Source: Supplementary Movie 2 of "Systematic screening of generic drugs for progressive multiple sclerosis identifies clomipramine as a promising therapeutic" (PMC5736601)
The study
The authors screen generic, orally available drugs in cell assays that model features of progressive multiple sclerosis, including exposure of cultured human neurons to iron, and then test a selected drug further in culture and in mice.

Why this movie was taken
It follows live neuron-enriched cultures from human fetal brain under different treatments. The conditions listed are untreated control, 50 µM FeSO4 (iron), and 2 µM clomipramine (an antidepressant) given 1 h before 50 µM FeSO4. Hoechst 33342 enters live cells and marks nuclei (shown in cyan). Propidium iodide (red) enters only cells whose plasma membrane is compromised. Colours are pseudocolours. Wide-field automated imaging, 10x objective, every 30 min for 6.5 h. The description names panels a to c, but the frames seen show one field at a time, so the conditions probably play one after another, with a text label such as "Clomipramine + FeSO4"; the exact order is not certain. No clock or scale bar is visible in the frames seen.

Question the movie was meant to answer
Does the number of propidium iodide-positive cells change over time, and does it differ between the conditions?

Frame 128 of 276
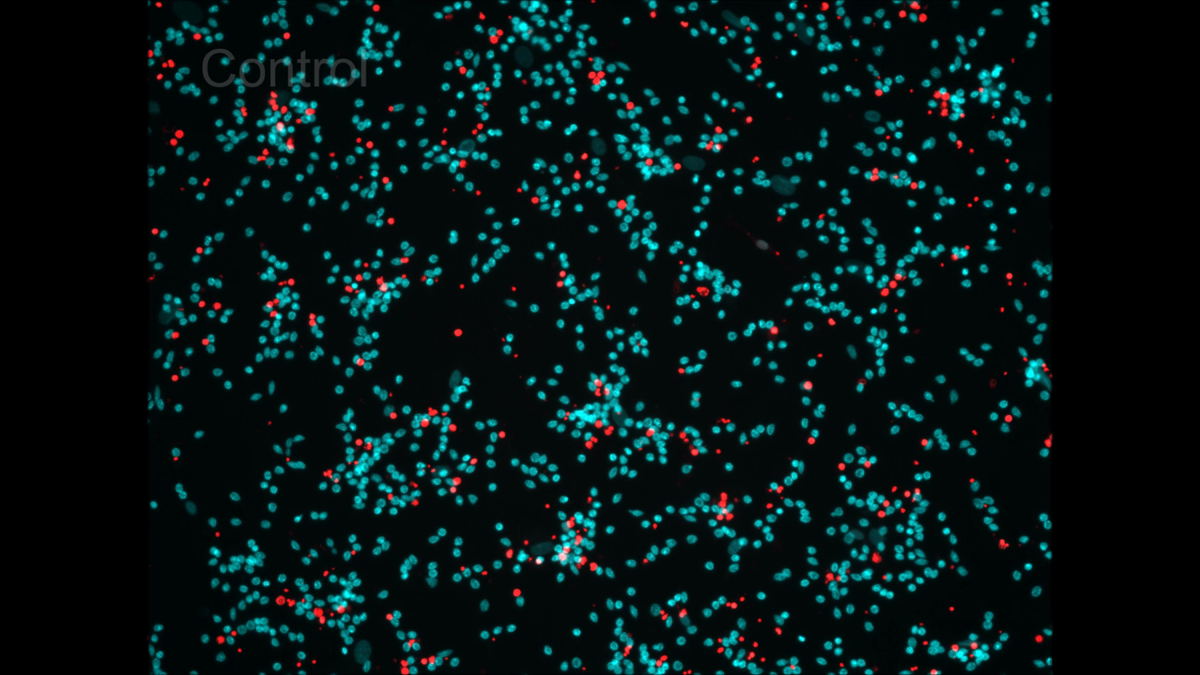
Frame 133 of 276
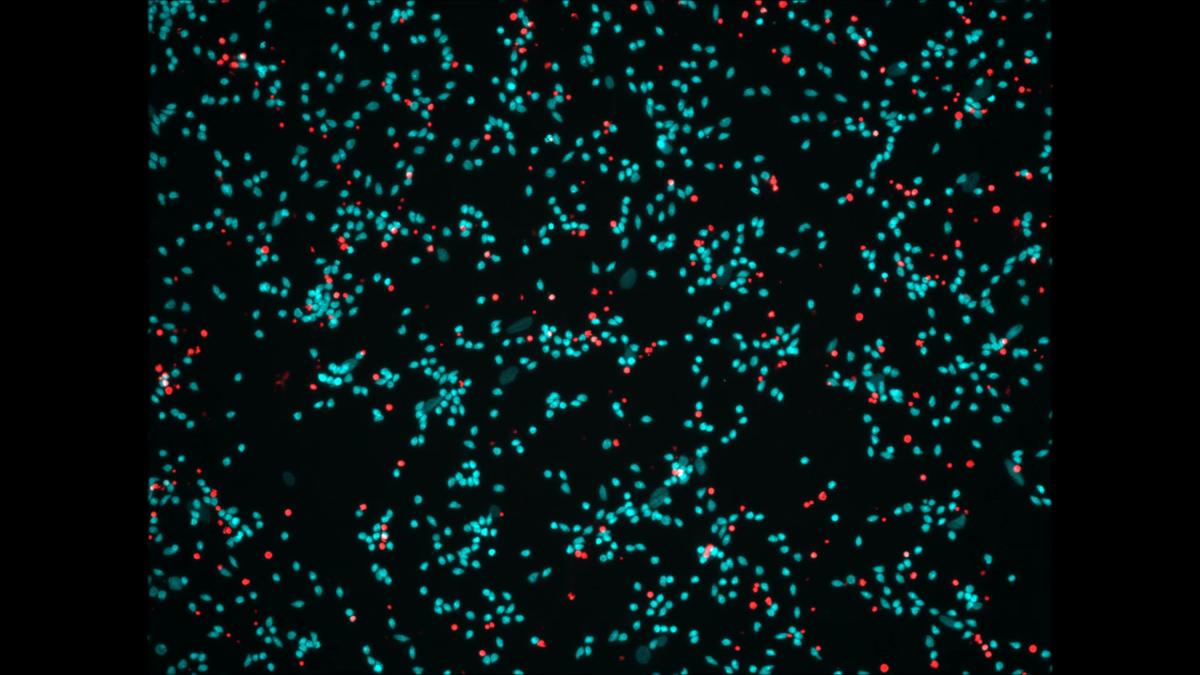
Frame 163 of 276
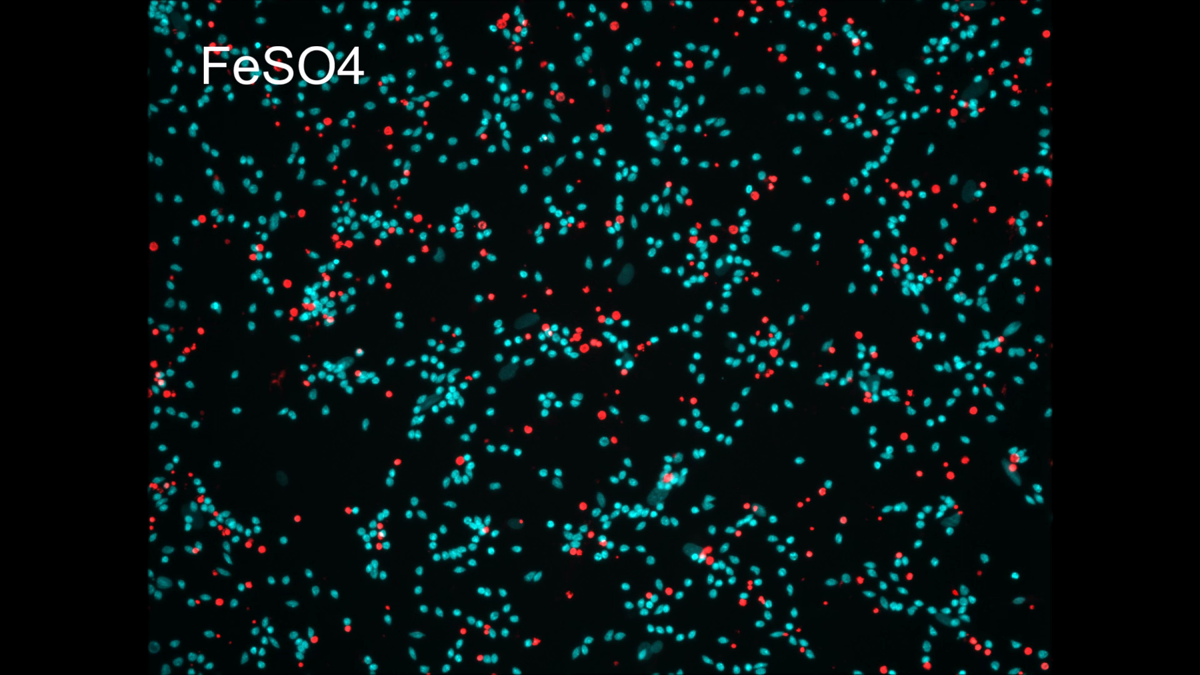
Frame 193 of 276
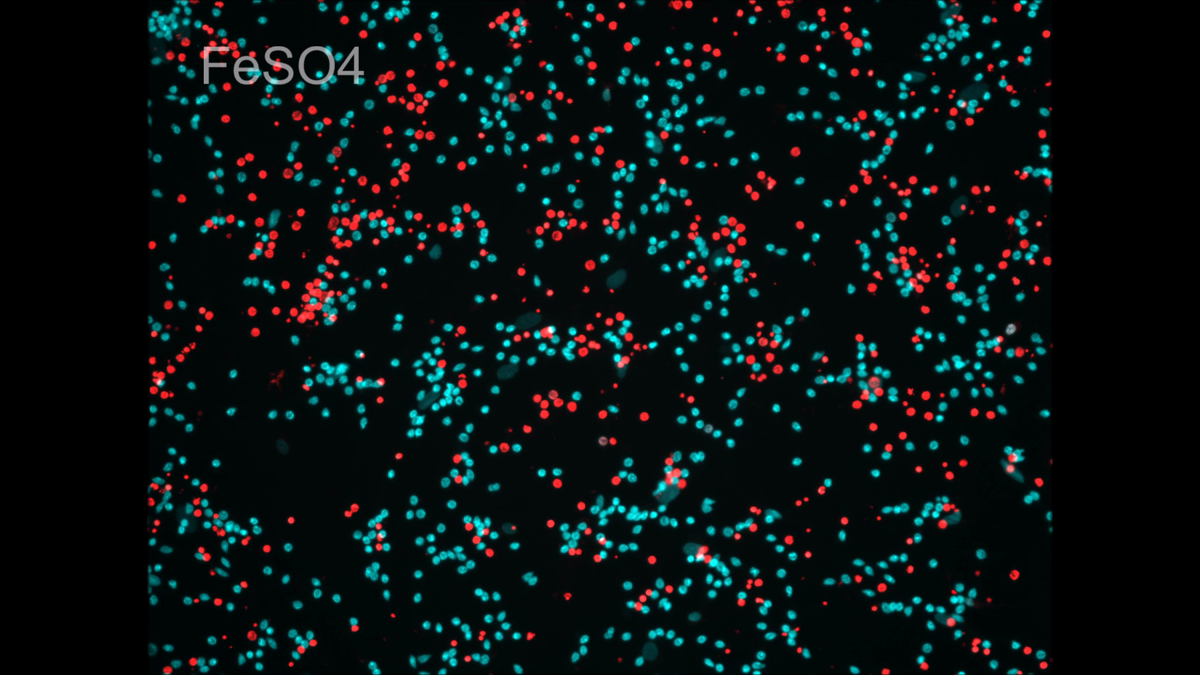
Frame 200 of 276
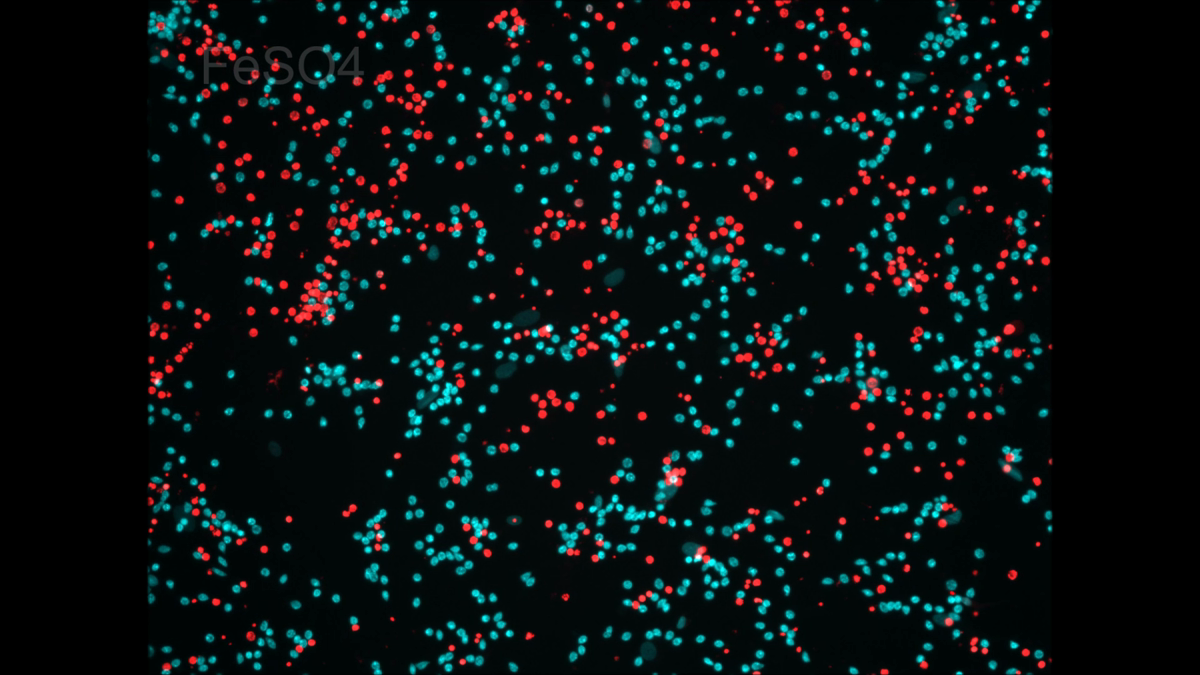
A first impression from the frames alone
Iron death takes whole local groups while adjacent groups stay sealed. Frames show the compact left cluster gaining propidium iodide from its lower-left side, and a small group below the central chain becoming almost wholly positive over about 1.5 to 2 h. The cluster just below the left one, and the lower central cells, stay mostly sealed. My earlier counts put neighbour co-death at about twice the rate expected from density. Ferroptosis can spread between cells in other systems. Spread here is inference; shared local iron, shared lineage or shared substrate could also explain it.

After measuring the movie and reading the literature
Iron kills neurons in patches, not clearly contagiously
In one iron-treated human neuron culture, small groups of cells die while nearby groups survive, but most of this is patchy death across the field, and a weak extra neighbour effect (about 1.2 times expected) did not repeat in the one other iron field checked, so these movies do not show death passing from cell to cell.

No test that could prove spread is possible here: there is no lipid-peroxide signal, ferrostatin or chelator arm, and images come every 30 min. What follows is about pattern; cause is untested.

When iron is added to human fetal neurons, death is uneven, as the first reader saw. In the iron-only field a group below the central chain loses 6 of 7 nuclei to propidium iodide within about 1.5 h. In a compact cluster 8 of 12 go, on its left side, while a cluster below it (3 of 11) and lower central cells (2 of 14) stay mostly sealed.

To ask whether death takes whole groups, I traced each dead nucleus back to its first red frame and compared neighbours with simulated deaths that keep cell positions and regional death rate. Much of the clustering is regional: 49% die at top left, 22-28% along the bottom. With that matched, neighbours within 28 px die together 1.2 times as often as expected (350 pairs vs 287, p 0.0005; 348 of 1,021 nuclei dead), not twice. Groups almost wholly dead are 3 of 41 against 1.2 expected (p 0.11).

The excess did not repeat in the only other iron field, Supplementary Movie 1: 645 pairs against 640, 542 deaths. A large regional patch of death is obvious there. Late control deaths give 44 against 49.

Contagion should mark time. Simulated spread strong enough to give the 1.2 excess brought close pairs together in death time (near/far 0.81±0.04; without spread 0.98±0.08); the movie gives 0.965. Cells beside nuclei already dead at the start die at their region's rate. Past and future neighbour deaths predict hazard equally in both fields, though that test is weak.

Some results go the other way. In Movie 2, death times agree better than expected at 8.5-14 px and at 20-28 px (p about 0.02-0.04), but not between. Touching nuclei with a clear gap between them still agree (71 pairs, p 0.02). In Movie 1 the same result falls from p 0.005 to 0.07 (147 pairs) once 8 merged detections are removed. None is corrected for the number of bins. Contact-limited spread stays possible, at about 8%.

The paper plots only the positive fraction over time (Figs 2b, 6c), and I found nothing spatial in the passages read. Ferroptotic spread is known by contact (PMC11947162), as trigger waves (PMC11639682) and, nearest, in human neurons deprived of antioxidants (PMC12618564). The best reading is patchy susceptibility or exposure. Imaging every few minutes with a lipid-peroxide reporter, with and without ferrostatin-1, would decide.

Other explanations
1. Short-range contagion between touching cells (about 10%). For: closer death times of touching nuclei in Movie 2, still present after merged detections are set aside (71 pairs, p=0.02); 8.5-14 px co-death 1.20x p=0.049 in Movie 2 and 1.13x p=0.048 in Movie 1. Against: in Movie 1 the timing result weakens to 6.81 vs 7.53, p=0.07 (147 pairs) once 8 merged pairs are removed; closest pairs (8.5-11 px) show no excess co-death (1.12x p=0.30; 1.02x p=0.45); no arrow of time in either field; 28 px excess does not repeat.
2. Measurement artefact behind the touching-pair timing (about 15%). Part is shown: in Movie 1, 8 merged detections with a death-time gap of 1.0 vs 7.5 expected drove much of the p=0.005. Red leakage is small (0-2% of live nuclei called red). It does not explain the visible groups.
3. Chance selection of eye-catching groups. Explains the extreme groups (p 0.11-0.30 at 60 px), not the pooled 1.2x in Movie 2. It acts together with patchiness rather than instead of it.
4. Cell density alone. Death rate is nearly flat with local density (0.31-0.40; isolated nuclei 0.20, n=30), and the null keeps positions.

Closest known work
Nearest: PMC12618564 (opened in passages): human iPSC neurons deprived of antioxidants; neuronal death attributed to ferroptosis spreads in a wave-like manner in live/dead time-lapse. Same: human neurons, time-lapse of death. Differs: no added FeSO4; here no wave was found.
PMC11947162 (opened in passages): optogenetic ferroptosis spreads to touching neighbours and needs extracellular iron. Same: contact range. Differs: HeLa cells, known starter cell, direct test.
PMC11639682 (opened in passages): ferroptotic trigger waves, about 5.5 µm/min over at least 5 mm. Differs: no front here.
PMC13440254 (opened in passages): review of localised and long-range spread, with a Spatial Propagation Index.
PMC13503882 (abstract only).
Left as new: only a measured patchiness of FeSO4 death in human fetal neurons, with a weak 1.2x neighbour excess in 1 of 2 iron fields.

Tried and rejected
- Backward linking of every nucleus: about 78% linked in the iron field and missed visibly dying cells; replaced by looking back from each final dead nucleus.
- First death-time pass counted some nuclei twice; repeated with a 2 px window and duplicates removed (63 removed, 165 in Movie 1).
- Hazard model on the first pass replaced by a rerun on cleaned data in both iron fields.
- Movie 2 control and clomipramine fields: 43 and 56 new deaths, too few to test clustering. Indapamide and desipramine fields of Movie 1: 62 and 40.
- Red leakage as main cause of timing agreement: rejected, 0-2%. Merged detections: matter in Movie 1 (8 pairs), little in Movie 2 (5 pairs).
- Ordered advance through the left cluster: not found, n=8.

